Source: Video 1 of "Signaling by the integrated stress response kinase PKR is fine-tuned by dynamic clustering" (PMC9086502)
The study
PKR is a kinase that detects double-stranded RNA and, when activated, phosphorylates the translation factor eIF2α as part of the integrated stress response. The authors use microscopy of living cells to examine how PKR behaves when it is activated.

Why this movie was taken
It is part of the basic description of the tagged protein's response to a synthetic activator. The cells are H4 human neuroglioma cells stably expressing human PKR with the red fluorescent protein mRuby inserted in its interdomain linker; endogenous PKR is knocked down by CRISPRi. They were transfected with 2 µg/ml poly I:C, a synthetic double-stranded RNA mimetic. Single panel, confocal fluorescence shown in greyscale; brightness reports mRuby-PKR. One image per minute for 105 min; the printed clock runs from 0 to 105 min (how its zero relates to the moment of transfection is not stated). Scale bar 10 µm. White squares were added by the authors to mark areas of interest.

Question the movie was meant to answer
Does the distribution of mRuby-PKR within the cells change after poly I:C transfection, and if so when, where and how?

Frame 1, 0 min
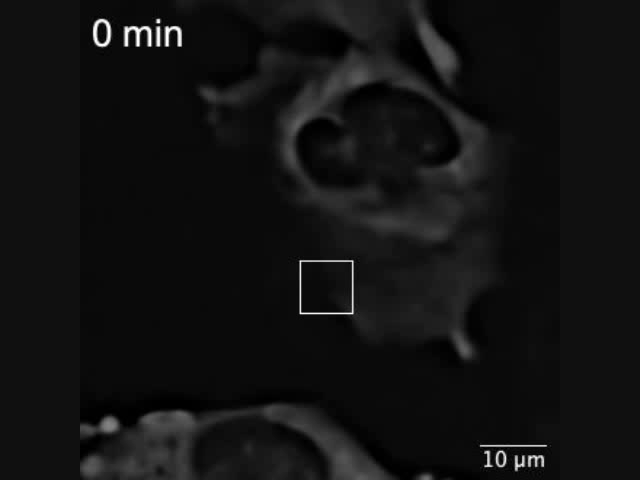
PKR is still spread through the cytosol of these H4 glioma cells, with no distinct clusters in the central cell. From other work, PKR carries two double-stranded-RNA-binding domains joined by a flexible linker to a kinase domain. Molecules that bind the same long duplex are brought together, dimerise and autophosphorylate, then phosphorylate eIF2α. Phosphorylated eIF2α inhibits its exchange factor eIF2B, so most translation initiation falls while some stress mRNAs are still translated. Poly I:C imitates viral duplex RNA, and the experiment asks whether engaging it also changes where PKR sits. With endogenous PKR knocked down, the tagged protein should be the main PKR present.

In the central cell, mRuby-PKR is strongest in the thick cytoplasm around a lobed, largely dark nucleus, as expected for a mainly cytoplasmic protein. The faint nuclear patches may be a small nucleolar pool. The spread lamella is dim, probably because it is thin rather than depleted, and the boxed area at its margin holds no focus yet. The lower cell has dark, vacuole-like holes in its cytoplasm and bright rounded bodies at its edge, possibly blebs or thick protrusions. Diffuse signal cannot show whether any PKR is already RNA-bound or active.

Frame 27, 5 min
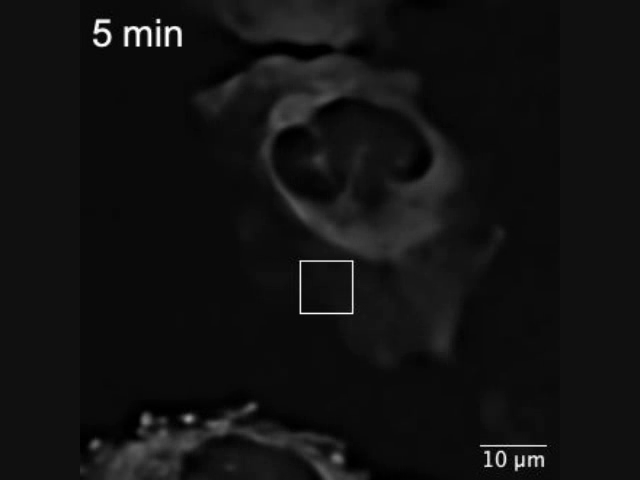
PKR remains dispersed in the central cell's cytosol, with no discrete cluster there or in the boxed area. Either little poly I:C has reached the cytosol or PKR is binding it without forming visible assemblies; these frames cannot separate the two.

The cells themselves are moving. The central cell reshapes its lamella and shifts its body slightly, while a gap opens between it and the upper neighbour. The lower cell's border is fairly smooth at 2 min, but from 3 min it carries many small bright bodies and short projections. Their position along the edge and rapid turnover fit blebs, ruffles or retraction fibres filled with PKR-containing cytosol better than kinase clusters. Actomyosin probably drives this, and the cause could be ordinary motility or transfection stress; a focus shift may contribute.

The central nucleus now shows thin strands between its lobes, so its internal signal is more likely cytoplasm in nuclear-envelope folds than the nucleolar pool suggested earlier.

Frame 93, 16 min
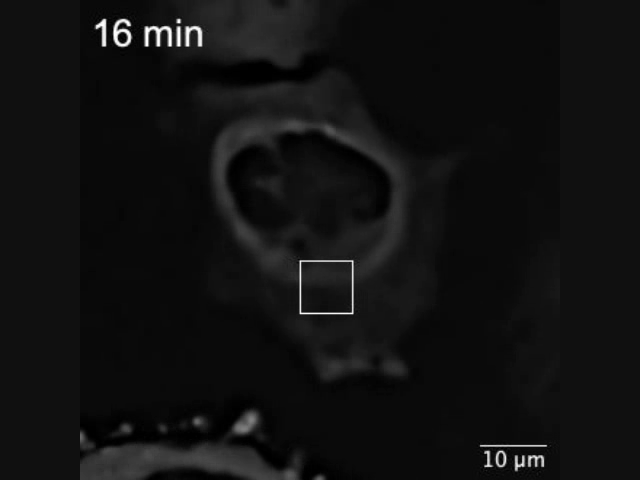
PKR in the central cell is still dispersed through the cytosol, and no compact, persistent focus has formed by 16 min. The boxed area brightens because perinuclear cytoplasm moves into it, not because PKR is recruited there. The neighbouring cells shift in a similar direction, so part of this movement is probably field drift. Small dsRNA-bound PKR complexes could still exist below what diffuse fluorescence can reveal.

The central cell also redistributes its cytoplasm: the thick region beside the nucleus thins into a more even rim, while the lamella rebuilds its far edge with small bright ruffles or folds. Brief bright streaks along the nuclear rim probably reflect local cytoplasmic thickness. The lower cell's bright bodies now stand apart from its main margin, some on stalks, which favours retraction fibres or other protrusions.

The patch in one nuclear lobe persists after the strands fade, so a nucleolar PKR pool remains possible alongside my envelope-fold explanation.

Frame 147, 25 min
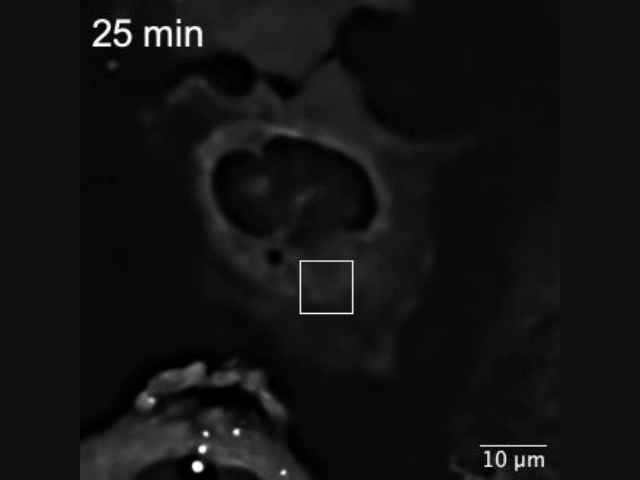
The lower cell has begun concentrating PKR into discrete cytoplasmic clusters. It has none through 18 min, but at 19 min compact, round foci much brighter than the surrounding cytosol appear all at once, and several persist to 25 min, the largest beside a dark region that is probably the nucleus. Unlike the shape-shifting edge bodies, these foci lie inside the cell and last. They probably form when long poly I:C duplexes reach the cytosol and bind many PKR molecules at once, though lysosomal mRuby is possible. Fewer foci are visible at 25 than at 20 min; fusion, dissolution or movement out of focus could explain this. Much PKR remains diffuse, and clustering alone does not show kinase activity.

The central cell forms no lasting foci: one faint speck beside its vacuole at 24 min is gone by 25, perhaps a small, early PKR assembly that dispersed or left the plane, and hazy brightening in the box fades again. This asynchrony probably reflects uneven poly I:C release, or the lower cell's apparently higher PKR level. The lower cell also pushes a ruffled margin toward its neighbour, with no evident link to clustering.

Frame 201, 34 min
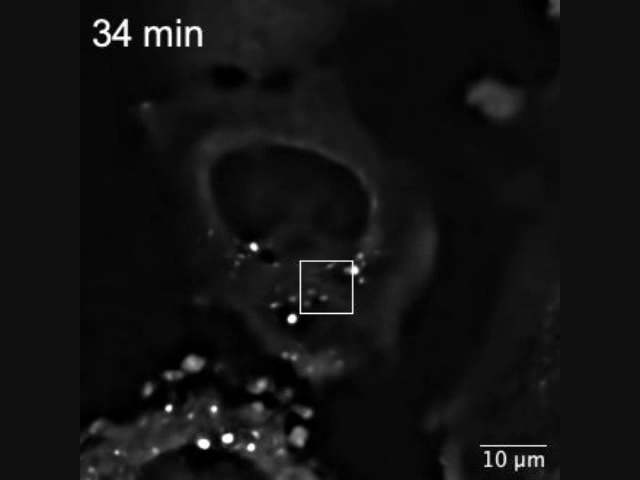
The central cell now clusters its PKR too, in separate local bursts rather than a cell-wide change. It has no foci at 26 min; at 27 min one compact bright focus and a fainter one appear beside the nucleus, next to a dark vacuole already there, and by 28 min the main focus has grown and several small satellites surround it. A second group, again one large focus with small ones, appears near the box at 32 min, and a third toward the opposite nuclear flank by 34 min, while the first large focus persists and its satellites thin out.

This pattern probably reflects poly I:C escaping from individual endosomes or lipoplexes, with PKR binding the duplexes close to each release site. Satellites may merge, disperse or leave focus. Such abrupt onset makes slow lysosomal mRuby accumulation less likely, and the dim central cell's response shows that high PKR level is not required.

The lower cell gains more foci from 31 min while its ruffled margin breaks into rounded bodies. The central cell's diffuse signal looks weaker, but recruitment, bleaching and a focus shift, suggested by its altered nuclear outline, cannot be separated.

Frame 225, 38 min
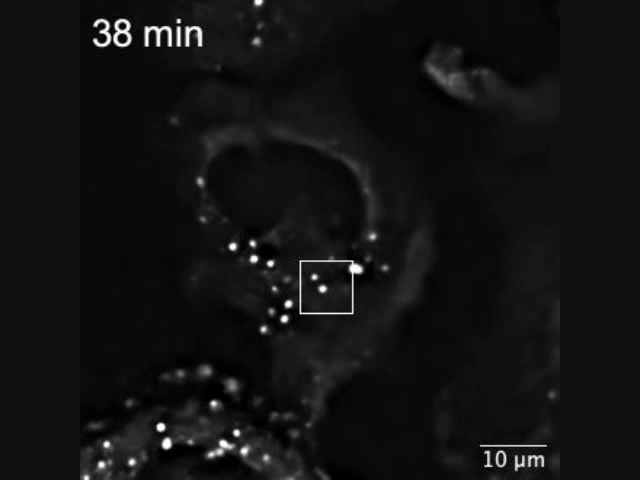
The central cell now spreads its PKR clusters along the whole near side of the nucleus, while a third cell, the upper neighbour, shows its first bright foci at 37 min. Staggered onset in three cells supports uneven delivery of poly I:C to the cytosol.

In the central cell, the faint, irregular specks in and around the box give way to fewer round foci by 36 min, suggesting that small PKR–RNA assemblies merge or grow while others disperse. Many more bright foci appear between 37 and 38 min. New RNA release is possible, but several sites brighten together as the nuclear outline changes, so a focus shift may reveal clusters already present.

The large cluster on the nuclear flank gains a lobe by 35 min and remains non-round through 38 min. Its parts are probably touching clusters that fuse slowly or not at all, unlike freely flowing droplets.

The lower cell's edge bodies join into a continuous arc at 35 min, then break up again, favouring sections through a moving ruffle.

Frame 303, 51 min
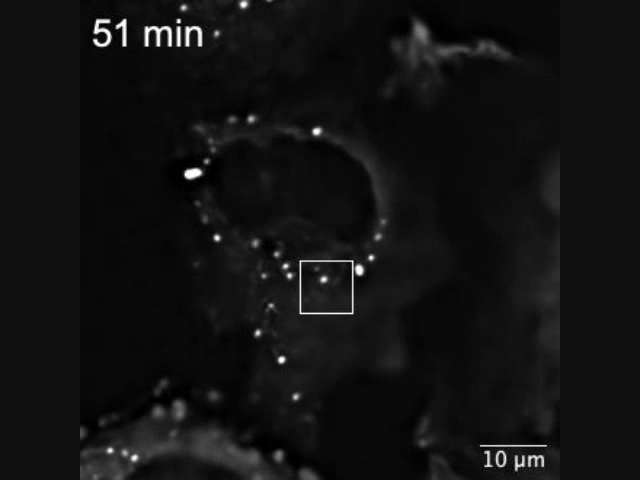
PKR clusters now coalesce in the central cell, and at least one pair behaves like a liquid. In the box, two separate foci at 38 min touch at 42 min, are a single body at 43 min and are round by 46 min. My suggestion that clusters fuse slowly or not at all was too broad. The large flank cluster stays elongated until 46 min and shortens only by 48 min, so it may be more viscous or RNA-crosslinked, or may simply have turned.

A very bright elongated cluster appears at the opposite nuclear flank between 50 and 51 min, where a smaller focus already sat; the signal there rises about threefold in that one minute, and small specks lie nearby. It resembles the 28 min burst and probably marks another local poly I:C release that feeds an existing site, although entry of a larger cluster into focus is possible. Other clusters reach the extension toward the lower cell, where some persist for minutes.

The lower cell now shows fewer, smaller foci against brighter diffuse PKR. Partial dissolution is possible, but its movement and a changed focal section could look the same.

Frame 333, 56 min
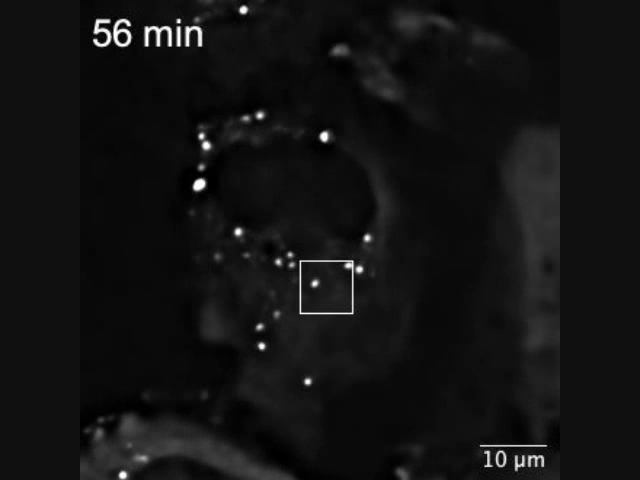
PKR clusters both fuse and come apart in the central cell. On the side of the nucleus opposite the large flank cluster, two foci touch at 52 min, form one elongated body by 53 min and are round by 54 min, a second liquid-like fusion after the one in the box. The very bright cluster that appeared by 51 min turns and becomes more compact but remains oval, consistent with slower relaxation, perhaps because more RNA crosslinks it. The fused focus in the box persists as a single body.

The large flank cluster does the reverse: it lengthens at 53 min and resolves into separate foci by 54–55 min. My reading of its shortening by 48 min as viscous relaxation is therefore weaker; it may have been adherent clusters seen end-on. Cytoskeletal or membrane movement could pull such a group apart, and part of it may leave focus.

The neighbour at the far side shows diffuse PKR without foci in this plane, consistent with uneven poly I:C delivery.

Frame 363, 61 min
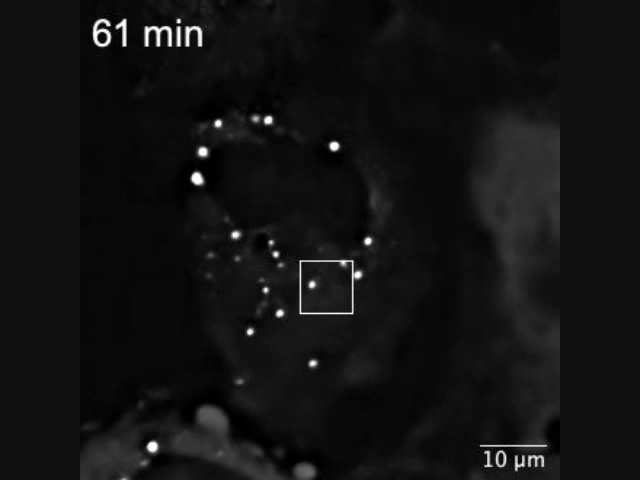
The central cell now mostly keeps and moves its existing PKR clusters, with no new burst like those at 28 and 51 min, suggesting that local poly I:C release has slowed or shifted out of this plane.

Contact does not always lead to fusion. The pair beside the box touches at 58 min, is apart at 59, touches again at 60 and separates by 61, while two foci along the far nuclear rim stay close throughout without becoming one. Different heights within the optical section could mimic contact, or membranes and crosslinked RNA may prevent merging. On the nuclear flank, a small focus meets a larger one at 60 min and only one body remains at 61, a probable fusion. The very bright cluster nearby is still not fully round. The fused focus in the box persists intact.

The lower cell extends large rounded bodies, probably blebs, by 61 min; they contain diffuse PKR but no foci. The far neighbour still shows no clustering.

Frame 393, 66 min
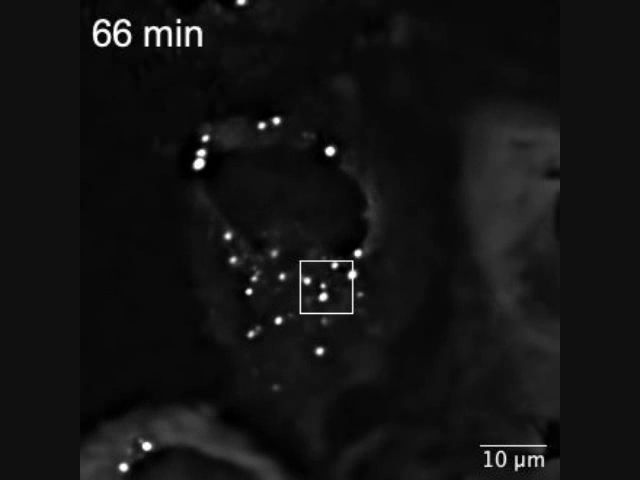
The central cell starts a new round of PKR clustering beside the nucleus, so the lull I noted by 61 min was brief. The box holds its established focus and rim clusters through 63 min. Faint specks and haze then gather there at 64-65 min, and by 66 min additional compact foci surround the older one. This again suggests PKR binding newly exposed poly I:C in many small assemblies that grow or merge. The established focus stays in view as they appear, which makes local assembly more likely than a focus shift, though entry from another plane is possible.

On the nuclear flank, the very bright cluster and its neighbour draw together from 64 min and touch by 66 min without becoming one body. Their dark surround could be image processing rather than PKR depletion. Faint threads among the foci at 62 min are gone by 63 min, perhaps moving assemblies or PKR along membranes.

The lower cell withdraws its rounded protrusions and smooths its margin, supporting transient blebbing; its internal foci persist.

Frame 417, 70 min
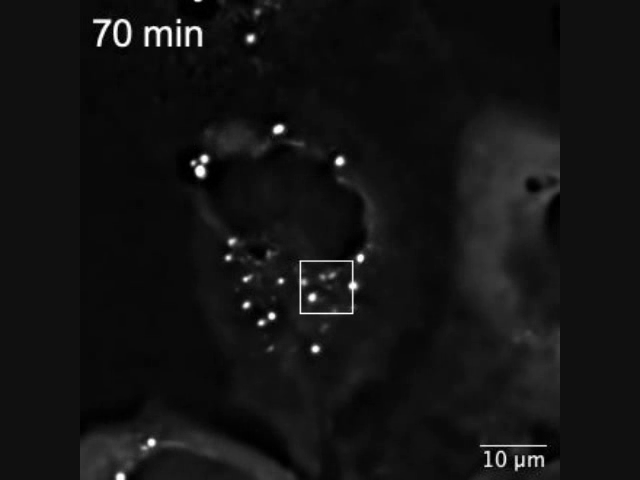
The central cell now consolidates its PKR clusters, with two more liquid-like fusions. In the box, the small focus above the established one reaches it at 67 min and is absorbed, leaving a nearly round body by 70 min. On the far nuclear rim, two foci remain distinct through 68 min, touch at 69 and form one slightly oval body by 70. If this is the pair I described by 61 min, close spacing only delayed its merger, perhaps until the foci shared the same height or were no longer held apart.

The flank group behaves differently: the very bright cluster and its neighbour still do not merge, and a small third focus moves beside them. More crosslinking RNA or an intervening membrane could explain this.

PKR near the nuclear side of the box changes from one compact focus to faint, irregular specks by 70 min, which could mean new assembly, dispersal or focal movement. The far neighbour develops faint specks at 70 min beside a dim oval that is probably its nucleus, possibly early clustering.

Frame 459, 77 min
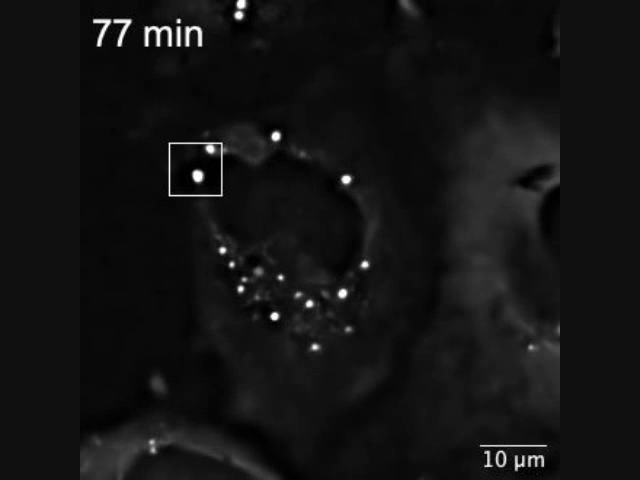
The central cell's brightest PKR cluster, beside the nucleus, now shows that it can fuse, but relaxes slowly. The small third focus is still separate at 71 min; by 72 min it is gone and the large cluster has gained a pointed end, which persists through 76 min before it shortens to a compact oval at 77. My contrast at 70 min was therefore too sharp: this cluster probably does coalesce, with more RNA crosslinking or its larger size slowing its return to a round shape. Its other neighbour touches or nearly touches it for several minutes, then moves away unmerged.

Smaller clusters merge faster. Below the nucleus, two foci touch at 73 min and are replaced by one larger, round focus by 74, which persists.

The irregular specks nearer the nucleus resolve into compact foci by 72–73 min, favouring assembly over dispersal, although fresh haze follows at 74. The far neighbour holds its first distinct, compact focus by 73 min, still beside the dim oval that is probably its nucleus, and one lasts there through 77 min, supporting delayed clustering in that cell.

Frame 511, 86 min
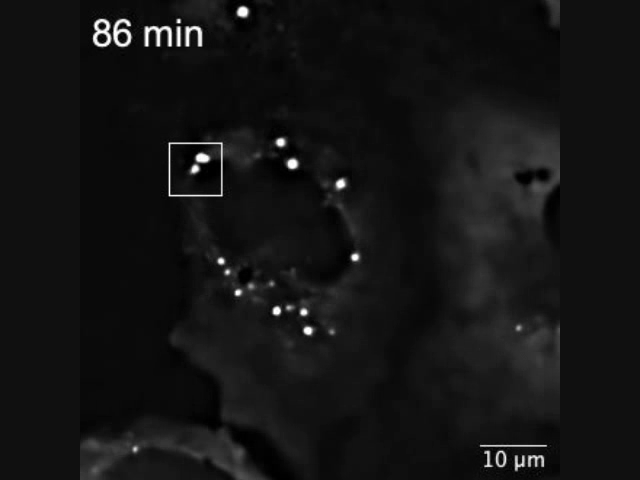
The central cell keeps consolidating small PKR clusters, but its brightest cluster does not behave as a simple fusing drop: it appears to divide. Now inside the box, it meets its neighbour at 80 min; by 81 min three joined lobes are visible, and by 82 one stands off while the other stays with the neighbour. They touch and part again, clearly separate at 85 min and almost touching at 86. Their combined area changes by only about a tenth from 80 to 85 min, so the large body has probably split rather than been joined by a hidden focus. Other work reports fission as well as fusion of PKR–dsRNA foci (PMC9388085). My 77 min reading of slow coalescence is therefore weaker; the body may have been adherent clusters.

Smaller clusters still merge. Below the nucleus, two foci seen at 80 min are replaced by one brighter body at 81, and in the upper neighbour a pair becomes one larger focus by 78 min that stays single and round.

A full-sized focus appears at the nuclear rim between 85 and 86 min, and a rim neighbour brightens by about a third. Movement into the plane could explain both, but earlier bursts began as abruptly, so local assembly is equally possible. Meanwhile the central cell's lower lamella sharpens into a spread margin beside the lower cell, probably ordinary motility.

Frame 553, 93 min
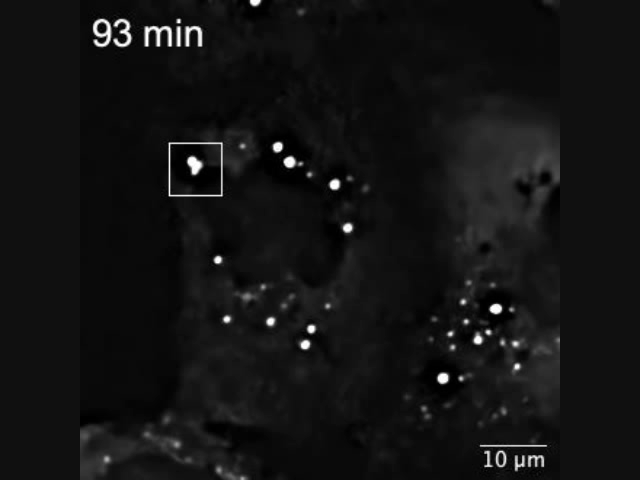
The far neighbour now undergoes a full burst of PKR clustering, the last of these cells to do so. Through 88 min it holds one distinct focus beside its probable nucleus. At 89 min a second focus appears about 5 µm away with hazy specks around it; by 90 min this newcomer is much larger and ringed by satellites, while the older focus keeps its place. The specks then spread farther through the cytoplasm, and a second large focus appears at 92 min. This abrupt, local start followed by spread fits poly I:C escaping there, with PKR binding RNA as it disperses, though a second release or entry from another plane could contribute. Diffuse PKR remains elsewhere in that cell.

The lower cell, almost without foci in this plane for many minutes, shows a crop of small ones at 93 min: renewed assembly, or a section that now cuts through existing clusters.

The central cell gathers fresh faint specks below the nucleus and beside its rim clusters, suggesting continued assembly. One lower focus becomes elongated at 88–89 min and is round by 90, a probable small fusion. The boxed chain compacts but is still lobed at 93 min, consistent with slow coalescence or tight adhesion. The nuclear-rim focus seen at 86 min persists.

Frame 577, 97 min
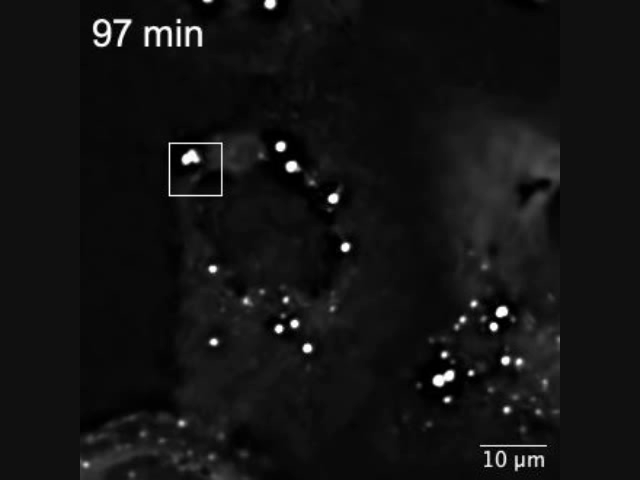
The far neighbour's PKR clusters are probably coarsening after their burst, but the section makes this hard to follow. At 95–96 min much of the fine speckle around its two large foci is replaced by fewer, more distinct medium foci, as expected if small PKR-RNA assemblies merge, grow or disperse. At 97 min about as many foci are visible as before the dip, so part of the loss was movement out of the plane. One medium focus seems to travel to the upper large cluster by 96 min but is still separate at 97. The lower large cluster, single at 95 min and slightly drawn out at 96, has a second lobe at 97. A focus may have docked there or come into view from another depth, so I would not call this fusion yet.

In the central cell, proximity again fails to produce merger: two foci on the far nuclear rim draw together until 96 min and part by 97, as does a pair below the nucleus. The boxed cluster turns but stays lobed, supporting very slow relaxation or adhesion. The faint specks below the nucleus resolve into compact foci, so small-scale assembly probably continues there.

The lower cell keeps its crop of small foci through 97 min.

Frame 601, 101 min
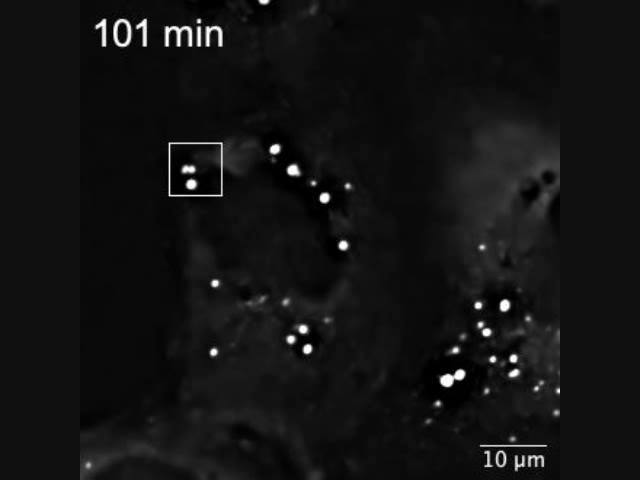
The boxed PKR group in the central cell comes apart. The lobed body at 97 min splits by 98 into a round focus and an elongated one, and by 100 the elongated part resolves into two closely spaced foci. Either separate clusters had been held together, perhaps through a shared membrane or crosslinked RNA, or one incompletely fused body has divided; both fusion and fission are known for PKR–dsRNA foci (PMC9388085). Cytoplasmic movement may have pulled the parts away. Below the nucleus, three foci crowd together at 99 min and separate again by 100.

The far neighbour still coarsens by fusion. Two small foci draw together at 99 min, form one slightly elongated body at 100 and a round focus by 101. Its upper large cluster loses its side lobe by 98, a probable merger, while the lower pair stays joined but distinct.

The lower cell's many small foci thin out at 98 min and are mostly gone by 99 as its outline changes, so a shifted section is likelier than dissolution.

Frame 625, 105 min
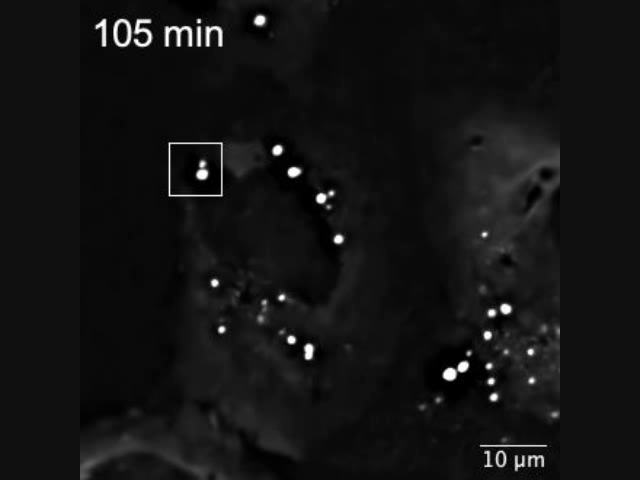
The boxed PKR clusters in the central cell come back together, so separation at 101 min was not final. The three foci draw into one lobed body by 103 min, and by 105 a large round focus carries one small one. Two have probably merged, or one is hidden behind another, so adhesion and slow coalescence may both act here. Below the nucleus, two foci approach at 103 min, touch at 104 and form a waisted body at 105, with fusion still undecided.

The far neighbour keeps its large pair distinct, while its upper large focus rounds up by 102 min. Fine specks gather above it at 103-104 min and are mostly gone by 105, consistent with continued small-scale assembly or focal movement.

Clusters persist to the end in the central and far cells, with no cell-wide dissolution there, probably because poly I:C remains in the cytosol. The lower cell shows almost no foci in this plane by now, and with its section changing I cannot tell whether they dissolved. Clustering alone still does not show PKR activity.

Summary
PKR binds double-stranded RNA. From other work, molecules sharing a duplex dimerise, autophosphorylate and phosphorylate eIF2α, which lowers most translation initiation. Here mRuby-PKR is mainly diffuse in the cytosol until 18 min. Compact cytoplasmic clusters appear in the lower cell at 19 min, the central cell at 27 min and the upper neighbour at 37 min. The far neighbour shows faint specks from 70 min, a distinct focus by 73 min and a full burst at 89–90 min. New clusters often appear locally as a bright focus with small satellites, probably where poly I:C reaches the cytosol. Small assemblies then give way to fewer, larger foci: in the central cell, detectable foci fall from about 30–40 at 38–42 min to about 23–27 at 96–105 min, while the typical signal per focus rises two- to threefold. Some foci merge (two in the box are one body at 43 min and round by 46 min; another pair fuses at 52–54 min) and others probably disperse or leave the plane. Other contacts end in separation, and the later boxed group divides at 81–85 min, rejoins, splits by 98–100 min and draws together again by 103 min. Clusters persist to 105 min in the central and far cells, when much PKR in the far neighbour remains diffuse; the lower cell's foci come and go with its plane.

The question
Yes: PKR changes from a diffuse cytosolic distribution to discrete, lasting cytoplasmic clusters, many of them perinuclear, with onset differing by roughly an hour between cells. The movie answers when, where and how clearly for these few cells: compare 0 min with 34, 61 and 105 min, and the far neighbour at 86 and 105 min. It answers only partly whether poly I:C is the cause, because the RNA is not labelled and no mock-transfected cells are shown; in A549 cells, labelled poly I:C does lie in such PKR foci (PMC9388085). A single plane makes cluster counts, some appearances and some fusions uncertain. Nothing here reports kinase activity, and in another movie of this study PKR with threonine 446 changed to alanine still clusters after poly I:C. The fall in diffuse signal cannot be assigned to recruitment.

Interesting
1. Cells cluster PKR in separate local bursts, for example in the central cell at 27–28 and 51 min and the far neighbour at 89–90 min. The 51 min burst enlarges a site that already held a focus, about threefold within a minute. Each burst may mark the rupture of one endosome or lipoplex. I am moderately sure. Labelled poly I:C imaged with a galectin reporter of endosomal damage should test this.

2. Clusters that touch have different fates: some round up within minutes, whereas others part, divide or stay lobed. RNA crosslinking, cluster age or an intervening membrane could slow fusion. Contacts between kinase domains may also hold clusters together, since a kinase-interface mutant clusters far less in another movie of this study. The variety is clear despite depth ambiguity; its cause is a guess. Other work also reports fusion and fission, with most PKR stably held in the foci (PMC9388085). Fast volumetric imaging and duplexes of defined length would help.

3. Many clusters in the central cell stay along the nuclear rim, as at 61 and 105 min. They may attach to nuclear-envelope or ER membranes, or simply occupy the thicker perinuclear cytoplasm. My confidence is low; the authors describe contacts with ER and mitochondria in other movies as transient. Membrane markers, tracking and microtubule disruption could separate these.

